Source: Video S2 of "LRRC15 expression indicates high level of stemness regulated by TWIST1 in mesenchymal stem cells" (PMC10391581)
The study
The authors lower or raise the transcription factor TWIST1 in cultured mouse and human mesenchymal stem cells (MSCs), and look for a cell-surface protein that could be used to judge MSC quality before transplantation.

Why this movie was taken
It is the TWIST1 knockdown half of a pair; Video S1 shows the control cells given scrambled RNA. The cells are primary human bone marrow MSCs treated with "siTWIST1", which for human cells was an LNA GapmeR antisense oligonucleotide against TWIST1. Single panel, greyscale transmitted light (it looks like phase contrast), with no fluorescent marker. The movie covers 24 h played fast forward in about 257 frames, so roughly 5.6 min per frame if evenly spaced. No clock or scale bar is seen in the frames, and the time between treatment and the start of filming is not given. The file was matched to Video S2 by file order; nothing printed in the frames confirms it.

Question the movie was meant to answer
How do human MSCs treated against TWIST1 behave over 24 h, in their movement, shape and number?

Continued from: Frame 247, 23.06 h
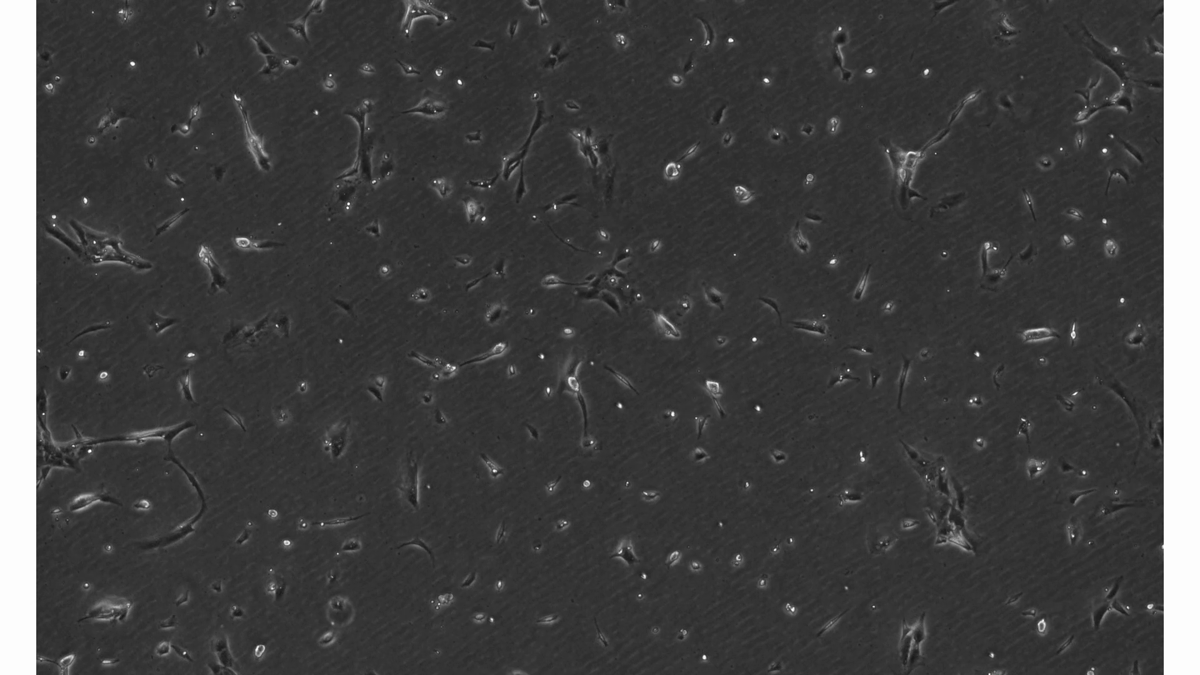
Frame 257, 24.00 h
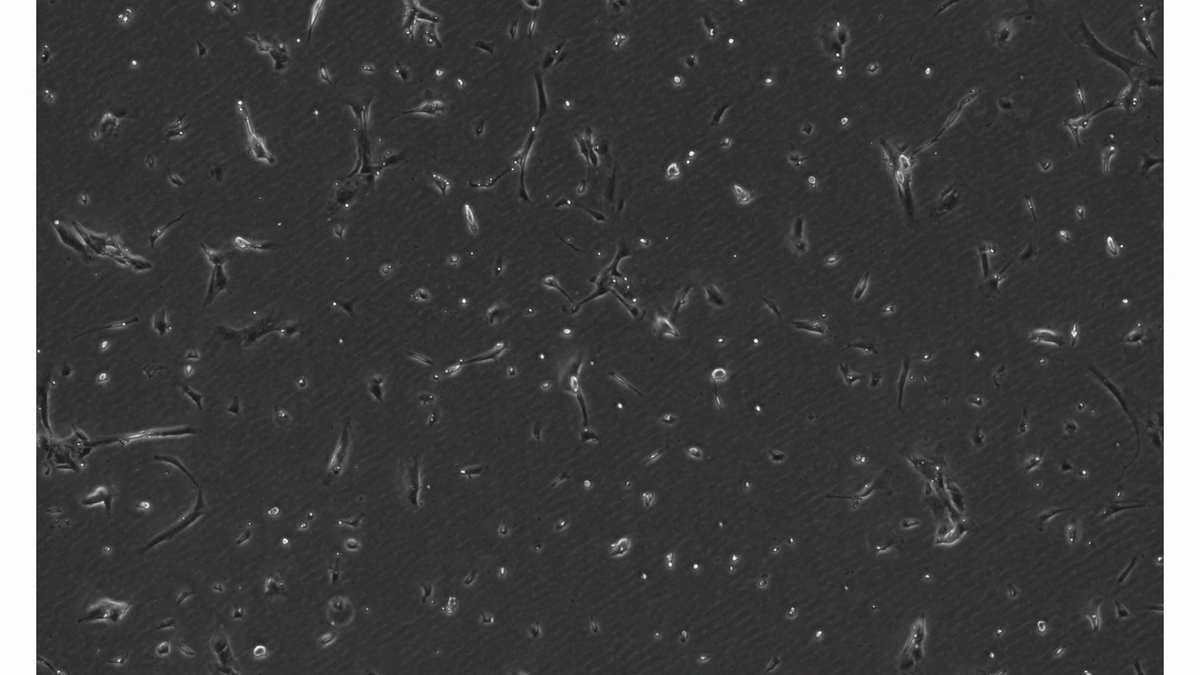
The few treated cells that remain spread end the day still remaking their adhesions, so traction and contact formation persist in them at 24 h. In the close-up, the central group's compact body spreads a lower-left leg from about 23.5 h. By 24 h its bright-tipped left cell meets the leg's end and no longer joins the body directly, and the body narrows into thin arms. New anchorage followed by myosin II tension along fewer axes fits this. Above, the forked group extends upward into a longer chain, and a ragged bright cell becomes a smooth spindle.

At lower left, the curved strand separates from the chain, so the joining I noted at 23.06 h was brief. A tailed cell right of centre rounds by 24 h, its fate unseen.

Over 24 h, spread cell bodies fell about five-fold, from about 390 to 80 in view, bright, rounded or drawn-in bodies tripled, and distinct bodies of all kinds dropped by about a third. Clear divisions were seen only in the first 12 h. In the scrambled-RNA movie, spread cell bodies instead tripled and divisions continued to the last hours. The treated population has therefore stopped expanding and mostly lost its spread shape, although knockdown itself is not visible here.

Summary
These human marrow stromal cells move by actin-driven protrusion, integrin anchorage and probably myosin II contraction. At 0 h most were flat, elongated spindles, many in chains and branched groups. Through the first 6 h they crawled slowly, pulled on one another and exchanged contacts, and their number held steady. At least seventeen cells divided clearly in the first 12 h, each rounding, pinching into a tight doublet and flattening as two. No clear division followed.

Between 6 and 9 h a second change began: spread, dark cells drew in and became bright, rounded bodies. Spread cell bodies in view fell from about 390 to 345 at 9 h, 190 at 16.8 h and 80 at 24 h, while bright ones tripled. Anchors failed repeatedly meanwhile; a tether snapped near 16.4 h and its trailing cell shortened slowly, which shows stored tension. The dwindling spread cells still formed new contacts at 22–24 h. Weakening adhesion, with some detachment or death, probably explains the shift.

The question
In movement, treated cells stay active but slow. An isolated spread cell typically shifts by a quarter of its body length in half an hour at first, and somewhat less later. This is about 70% of the scrambled-RNA cells' shift at the start and 40–45% at the end, because control cells speed up. In shape, treated cells go from mostly spread spindles to mostly small, rounded or drawn-in bodies; control cells stay spread and align as they crowd. In number, distinct treated bodies fall by about a third, although overlap and debris make this rough, while spread control bodies triple in the same 24 h and divide to the last hours. The pair fits a requirement for TWIST1 in expansion, as does faster expansion of TWIST1-high marrow stromal cells in other work (PMC7002702). It does not prove it: one field per condition is shown, knockdown level and treatment timing are unseen, and oligonucleotide toxicity or imaging stress could contribute.

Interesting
1. Division fades out at about 12 h rather than being absent from the start. Cells already committed to mitosis may finish while later cells stop before it, or rounding may remove cells before they divide. I am confident of the timing, not the cause. EdU pulses, a cell-cycle reporter and p16 and p21 staining at 0, 6, 12 and 24 h would separate these.

2. Rounding accumulates although single cells can re-spread, one after about two hours. Loss of adhesion or viability is outpacing recovery. LNA gapmers can also injure cells by cutting unintended RNAs, as shown in mouse liver (PMC4961955). Caspase and membrane-integrity dyes would separate death from retraction; a second GapmeR sequence and a GapmeR-resistant TWIST1 would test whether TWIST1 loss is responsible.

3. Some groups outlast the surrounding turnover. The flat group at lower right survives all 24 h, but looks narrower and brighter-edged at the end. Its large, flat cells may act as lasting anchors, and deposited matrix could help. Persistence is clear; the mechanism is a guess. Paxillin and fibronectin imaging, traction microscopy and low-dose blebbistatin could test it.

